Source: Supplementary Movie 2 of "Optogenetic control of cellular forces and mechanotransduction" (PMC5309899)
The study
The authors build light-controlled tools to act on RhoA signalling and contractility in cultured MDCK epithelial cells. They use the CRY2/CIBN pair, two proteins designed to bind each other under blue light. The catalytic (DHPH) domain of the RhoA activator ARHGEF11 is fused to CRY2-mCherry (called optoGEF-RhoA), and CIBN is anchored to a chosen membrane.

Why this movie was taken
It is part of the basic test of the version in which CIBN-GFP is anchored to the mitochondrial membrane (mito-CIBN-GFP). Sparsely distributed MDCK cells were transiently co-transfected with mito-CIBN-GFP and optoGEF-RhoA. Single greyscale panel, spinning disk confocal: brightness is the mCherry signal of optoGEF-RhoA; the GFP anchor is not shown. Two pulses of 488 nm light, 10 s apart, were given from t=0 only in the centre of the field, an area the caption says is marked by a blue dashed rectangle; cells outside it were not targeted. Printed clock runs from -50 s to 460 s, about 10 s per frame. Scale bar 20 µm.

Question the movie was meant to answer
Does the distribution of optoGEF-RhoA inside cells change after the blue pulses, and if so in which cells, how soon, and what happens to it over the following minutes?

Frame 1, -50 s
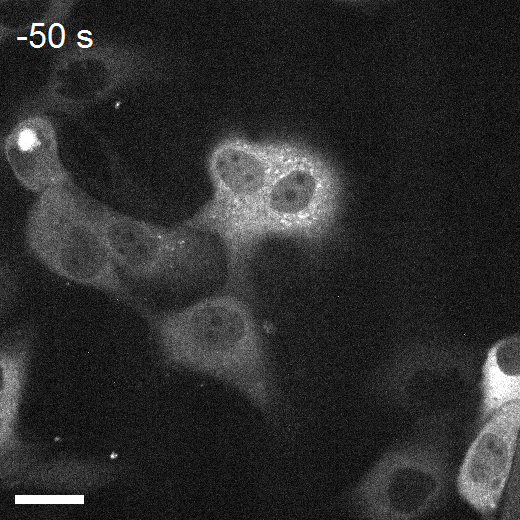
These MDCK cells carry a two-part switch. OptoGEF-RhoA is the RhoA-activating DHPH domain of ARHGEF11 fused to CRY2-mCherry, and its partner CIBN is fixed on the mitochondria. Blue light makes CRY2 bind CIBN within seconds in other work, and the pair separates over minutes in the dark. Light should therefore pull the GEF out of the cytosol onto mitochondria, away from the plasma membrane where RhoA normally drives actomyosin contractility. The movie tests that relocation, not contractility itself.

Before any pulse, most cells hold optoGEF-RhoA as a freely distributed pool: it fills the cytoplasm smoothly and is weaker in the nuclei, where nucleoli stand out as darker spots. Expression differs widely between cells, as expected from transient transfection, and how many also carry the anchor cannot be seen here.

The brightest central cells, with two adjoining nuclei, are an exception. Their cytoplasm is already granular, with bright puncta crowded around one nucleus. This may be some binding to mitochondria before the pulses, from stray light or dark affinity, or simply vesicles or clusters of overexpressed protein. A neighbouring cell in the chain has a few similar puncta, and a rounded cell at its far end holds one large bright mass, probably an aggregate. These are the baselines for judging any recruitment.

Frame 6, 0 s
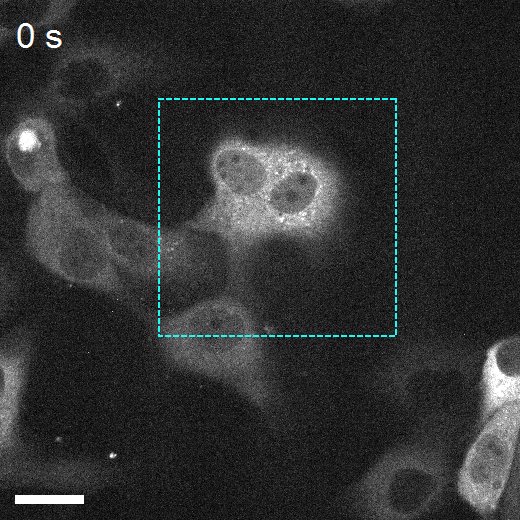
OptoGEF-RhoA holds its dark distribution through the whole 50 s before stimulation. In the central cells the cytoplasm stays granular, with the same bright puncta around one nucleus, neither accumulating nor clearing, and in the other cells the GEF remains diffuse. The light used to excite mCherry is therefore not driving detectable recruitment by itself, as expected because CRY2 responds to blue light. The stable puncta argue against ongoing dark binding but do not reveal what they are: pairs formed earlier would barely decay in 50 s.

The target area now marked contains the central cells, the punctate end of the neighbouring chain cell, and roughly the upper half of the cell below, with its edge crossing that cell's nucleus. No relocation is visible yet, so this frame probably precedes the pulse or any response to it. The partly covered cells will be informative, since free GEF can probably diffuse between their lit and unlit cytoplasm within seconds to tens of seconds.

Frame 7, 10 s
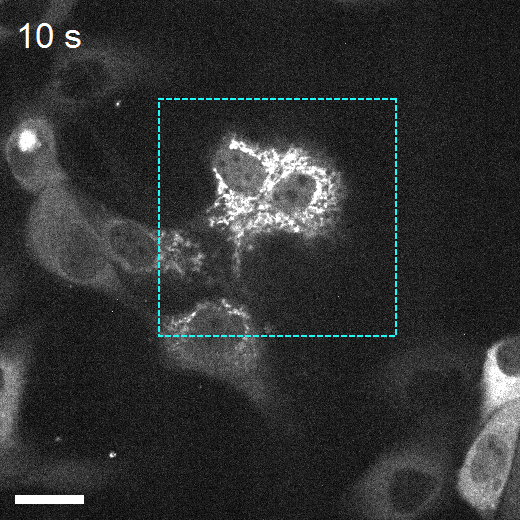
OptoGEF-RhoA leaves the cytosol and binds mitochondria within one 10 s interval, probably after the first pulse alone. In the central cells the smooth cytoplasmic signal collapses onto a bright, branching network around both nuclei, and the cytoplasm between and beyond its strands darkens, including the rim beside one nucleus. Mitochondria lie only micrometres apart, so light-activated CRY2 can diffuse to CIBN within seconds; in fission yeast a CRY2 fusion reaches membrane-bound CIBN with a half-time of about 1 s [PMC7565336]. The nuclei keep most of their signal, as expected if this large fusion crosses the nuclear envelope slowly.

Capture is so far local even within a cell. The chain cell lights up mitochondria mainly at its illuminated end, with only a faint rim along the unlit side of its nucleus, and the lower cell mainly around the lit half of its nucleus, with weak strands just past the boundary and diffuse GEF farther away. Activated CRY2 probably meets the nearest anchors first and has had only seconds to spread. Fully untargeted cells do not change. All three responding cells must carry the anchor. The earlier puncta now merge into the network, which fits mitochondria but does not prove it.

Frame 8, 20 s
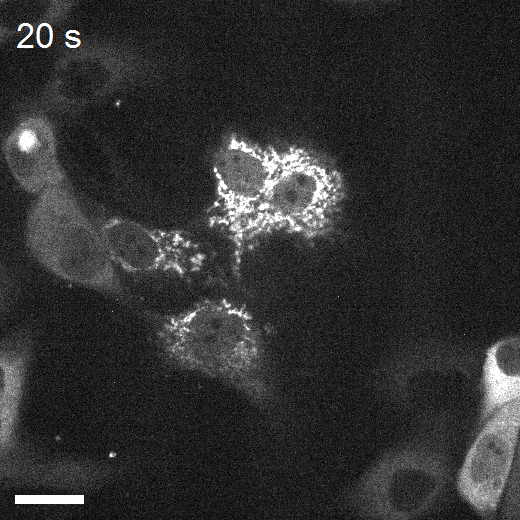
OptoGEF-RhoA recruitment extends beyond the lit area as the second pulse is given, but only within cells that reach into it. In the lower cell, the GEF now marks granular mitochondria below and beside the nucleus, in cytoplasm that was mostly diffuse 10 s ago, and the smooth signal there fades. In the chain cell, bound signal at the illuminated end roughly doubles, and the faint rim around the unlit side of the nucleus becomes distinct. The lit end as a whole is now nearly half as bright again as before the pulses, so it has probably drawn GEF in from the rest of the cell. Some activated CRY2 probably also diffuses out through the shared cytosol and binds CIBN on unlit mitochondria. Scattered blue light could contribute.

A few faint dots lie in the dim lit cytoplasm between the chain and lower cells, either a thin extension of one of them or a weakly expressing fourth cell. The central cells gain little beyond a sharper network, so most of their available cytosolic GEF was captured in the first interval. Their nuclei still hold a diffuse pool, roughly a tenth weaker than before the pulses. The chain cell's untargeted neighbour stays diffuse, consistent with no transfer between cells, though it may lack the anchor.

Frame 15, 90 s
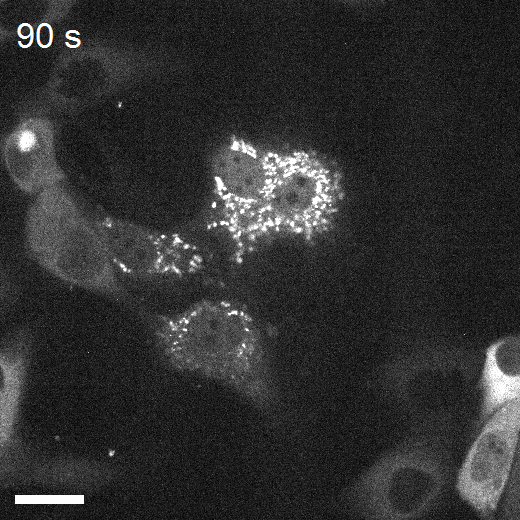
Once recruited, optoGEF-RhoA mostly stays bound but gathers into fewer, brighter patches. In the central cells the branching network has become separate beads, and by about 50 s much of the coarsening is already visible, with slower sharpening afterwards. In the thin process below them, the strand of loaded mitochondria draws in: by about 70 s its bright end is a single large bead roughly 4 µm nearer the cell body. In the chain cell, the thin rim around the nucleus breaks up into a short bright segment and a few spots. In the lower cell, bright dots persist around the nucleus while the fine granular signal in its unlit part fades into smoother cytoplasm.

CRY2 also self-associates after blue light, more readily when concentrated on a membrane [PMC5482817], so clusters probably hold the GEF by multiple bonds. The central and chain cells still hold about nine tenths of their peak bound signal, as far as clipping of the brightest beads allows a reading, while the dimmer lower cell has already lost about a quarter; sparsely loaded mitochondria probably lose it first. Mitochondria may also be moving, fragmenting or being clumped by bridging CRY2; without the GFP anchor these cannot be separated. Untargeted cells remain diffuse.

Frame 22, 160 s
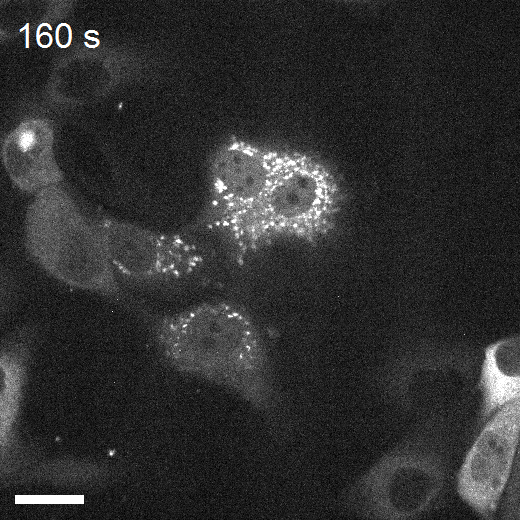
OptoGEF-RhoA is now being released from mitochondria back into the cytosol, gradually rather than in a step. In the central cells, many beads dim and the dark gaps between them fill with smooth signal, most clearly in the cytoplasm below the two nuclei. The chain cell regains a diffuse haze around its nucleus as its bright segment fades. The lower cell keeps only a few dots around the nucleus while its unlit part becomes almost uniform. Bleaching could dim beads but would not refill the cytosol, and nucleoli and small beads remain sharp, so defocus is an unlikely cause.

With no further blue light, CRY2 is probably reverting to its dark state and letting go of CIBN, on the minutes scale known from other work. The brightest clusters persist longest, which fits the idea of multiple bonds or simply a larger starting load. One elongated patch beside a central nucleus rounds into a compact clump, so some mitochondria may be changing shape or aggregating. Untargeted cells stay diffuse.

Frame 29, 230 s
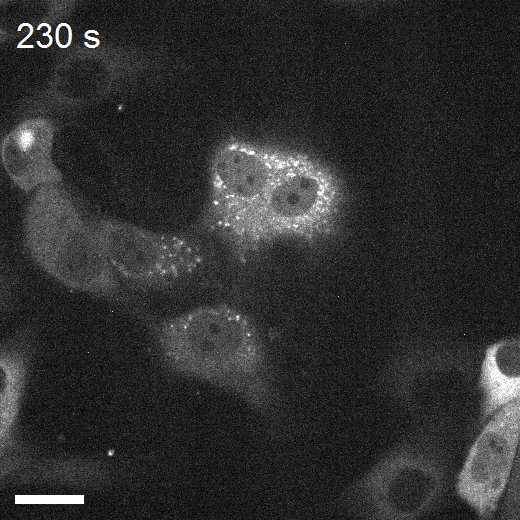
OptoGEF-RhoA leaves the mitochondria faster than before, and the central cells have regained much of their cytosolic pool. Beads below their two nuclei shrink or fade while smooth signal fills that cytoplasm, so the nuclei again stand out as darker areas, as they did before the pulses. The loss has sped up rather than slowed: in the chain cell the bound signal hardly fell in the first minute and a half, but drops from about 60% of its peak at 160 s to about 20% now. CRY2-CIBN pairs separating independently would be lost fastest at the start. A delay fits clusters held by several bonds, or freed GEF rebinding to spare anchors while CRY2 is still active, though clipping of the brightest beads could hide some early loss.

In the chain cell, most beads dim roughly in place at the illuminated end, suggesting that mitochondria lose bound GEF rather than move away. The lower cell is nearly diffuse, with a few dots beside its nucleus. The compact clump beside a central nucleus loosens by about 190 s into smaller, dimmer beads. That weakens the idea of lasting aggregation and fits reversible CRY2 bridging, though mitochondrial movement could contribute. Untargeted cells remain diffuse. The aggregate in the rounded one has lost about a third of its bright area since before the pulses, far less than the beads but not stable; bleaching of roughly a tenth explains only part, and movement of that cell may explain the rest.

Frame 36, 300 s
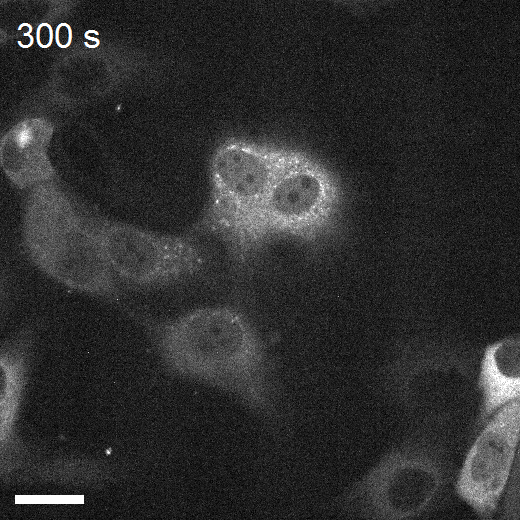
OptoGEF-RhoA is now mostly back in the cytosol of the illuminated cells, about five minutes after the pulses. Less than a tenth of the peak bound signal is left in most of the illuminated cytoplasm, somewhat faster than the five to six minute half-life reported for CRY2-CIB1 [PMC10656424]. In the central cells the coarse beads fade progressively into fine grains, leaving a granular ring around one nucleus and a short bright streak along the other, while both nuclei stay darker than the refilled cytoplasm. The remaining grains again crowd around one nucleus, much as they did before stimulation. The chain cell keeps only faint dots at its lit end, and the lower cell a weak rim around its nucleus.

The aggregate in the untargeted rounded cell keeps shrinking and dimming while that cell shifts and one side turns concave. It received no pulse, so this is probably reshaping or movement of the aggregate out of the focal plane. Defocus could in principle also exaggerate bead loss elsewhere. Still, the central cells' nucleoli remain distinct, so release is probably the main cause there.

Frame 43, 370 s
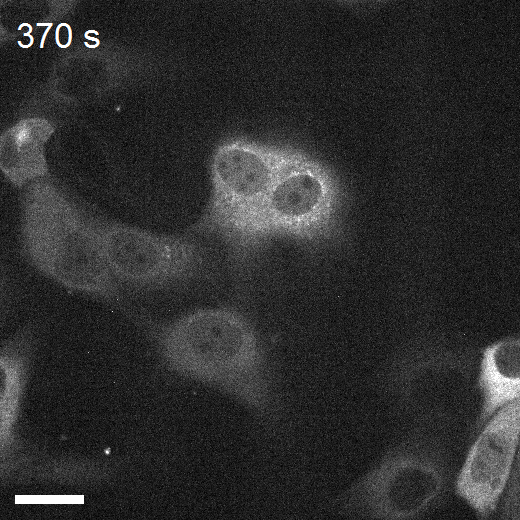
OptoGEF-RhoA has almost completely returned to the cytosol, so the switch is close to its dark state about six minutes after the pulses. In the lower cell the last dots beside the nucleus fade by about 330 s, leaving diffuse GEF while its nucleoli stay distinct, which argues against defocus. In the chain cell, dots near the tip disappear, leaving a small group beside the nucleus that is by now no brighter than the puncta seen in this cell before the pulses. The central cells lose the beads along their outer edge and most of the streak beside one nucleus, and their cytoplasm becomes smoother and finely grained.

What remains is mainly a granular ring around the other central nucleus. Because puncta were present there before stimulation, this is probably a return to baseline plus a little slowly released GEF. Those baseline puncta could be mitochondria with dark-bound GEF or unrelated vesicles. The lack of any lasting bright clumps further supports reversible clustering. Untargeted diffuse cells show no redistribution.

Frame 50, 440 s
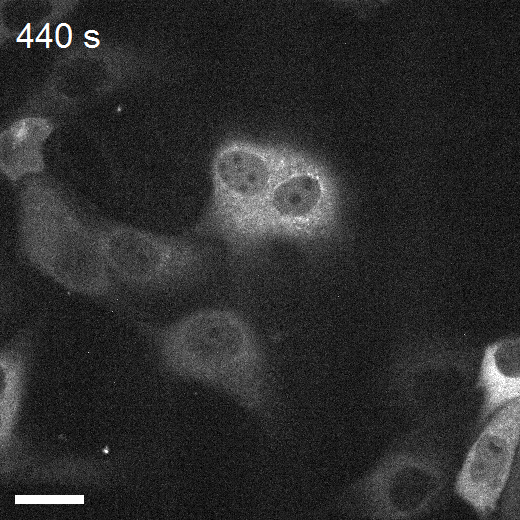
OptoGEF-RhoA has nearly settled at its dark distribution, and little is left to release. In the chain cell, the small group of dots beside the nucleus fluctuates and is faint at 440 s. These dots were already no brighter than the cell's pre-pulse puncta, and its nucleoli are also less crisp in the final frame, so bleaching and slight defocus probably explain the fading better than release does. The lower cell stays diffuse.

In the central cells, the cytoplasm remains finely grained, and the bright puncta around one nucleus barely change over these 70 s. Light-recruited GEF should keep leaving, so their persistence strengthens the view that they are mainly the pre-stimulation structures, whether dark-bound mitochondria or vesicles.

Recruitment therefore took about 10-20 s and occurred only in cells at least partly within the lit area. About half of it was lost by 150-190 s and nearly all by five to six minutes. The recovered cytosolic pool is probably available for another pulse, though this movie does not test that or any RhoA activity. The untargeted cells show no recruitment.

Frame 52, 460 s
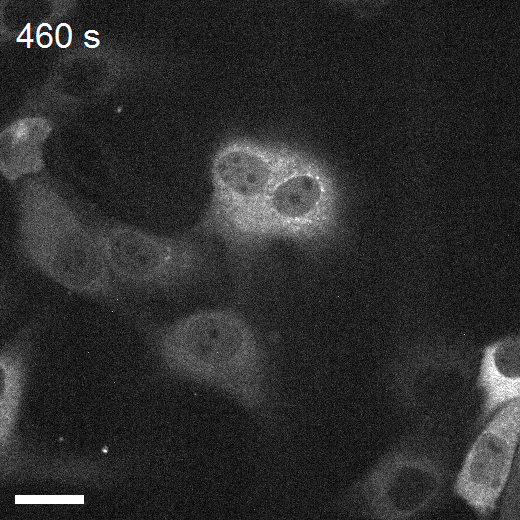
OptoGEF-RhoA shows no further net release over these last 20 s, so the illuminated cells appear to have reached their dark steady state. The central cells keep a smooth, refilled cytoplasm with the same small puncta around one nucleus, and the lower cell stays diffuse.

In the chain cell, a few dots beside the nucleus stand out again, more clearly than at 440 s, while its nucleoli also sharpen slightly. Without a new pulse, this is more likely a small focus shift than fresh recruitment. They match the brightness of the few puncta this cell had before stimulation once bleaching of about a fifth is allowed for, so they are probably those baseline structures, perhaps with a little GEF still bound.

The untargeted cells remain diffuse. The light-driven pool has thus essentially returned to the cytosol by the end, while the identity of the residual puncta stays open without the GFP anchor channel.

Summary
OptoGEF-RhoA works as a movable RhoA activator: blue light makes its CRY2 part bind CIBN on mitochondria, and darkness lets it go. From -50 to 0 s, it filled the cytoplasm of most cells, with stable puncta in the central cells and a few in the chain cell. By 10 s it had left the cytosol for a branching network around the central nuclei and for mitochondria in the two partly lit cells. By 20 s recruitment had reached unlit parts of those cells, while the nuclei kept a diffuse pool. The network became beads by about 50-90 s. Release was slow at first, especially in the central and chain cells, then faster: the central cytosol began to refill by about 130 s, half of the bound signal was gone by about 150-190 s, and nearly all by 300-350 s. Other work reports a CRY2-CIB1 half-life of about five to six minutes [PMC10656424], so the loss here is on the same scale but somewhat quicker. At 460 s mainly baseline-like puncta remained. Sequestration probably keeps the GEF from plasma-membrane RhoA, but RhoA activity was not measured.

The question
Yes. OptoGEF-RhoA moves from the cytosol to mitochondria-like structures, but only in cells at least partly within the lit area: the central cells, the chain cell and the lower cell. The 0 and 10 s frames show the onset within one frame interval, and 20 s shows nearly full recruitment. The 90 s frame shows beading, the 160, 230 and 300 s frames show release, and 370-460 s shows near-complete recovery. Untargeted cells show no recruitment, though whether they carry the anchor is unknown. The movie answers which cells, when and how long clearly, but mitochondrial identity only partly, because the anchor channel is absent.

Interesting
The captured GEF changes from a network into beads before most of it is released, and its loss starts slowly, unlike simple independent unbinding. CRY2 may cluster on mitochondria and hold by several bonds, or mitochondria may fragment, move or clump; one strand in the thin process drew in by about 4 µm by 70 s. The beading is certain, its cause is not, and clipping of the brightest beads may exaggerate the delay. Imaging an independent mitochondrial marker at lower gain, and comparing a CRY2 variant with reduced clustering, would separate these.

Mitochondria in unlit parts of the lower and chain cells capture GEF by 20 s. Activated CRY2 probably diffuses there, but scattered light is possible. In the companion movie with the anchor on the plasma membrane, neighbouring cells just outside the lit area stay diffuse, which argues against light scattering far. I am confident of the spread and moderately so of diffusion. Faster imaging of a single pulse at varied distances, with a light-dose control, would test this.

The lower and chain cells shift as whole cells by about 2-3 µm away from the central cells while the thin process between them thins. A loss of tension could contribute, since traction falls in the companion movie in which the GEF is recruited to mitochondria. But the chain cell's untargeted neighbour shifts about as far and the rounded cell also moves and reshapes, so ordinary motility is just as likely; cells at the far corner stay put, so stage drift is not the cause. My confidence is low. A membrane marker, a RhoA biosensor and a CRY2 control lacking DHPH would test it.

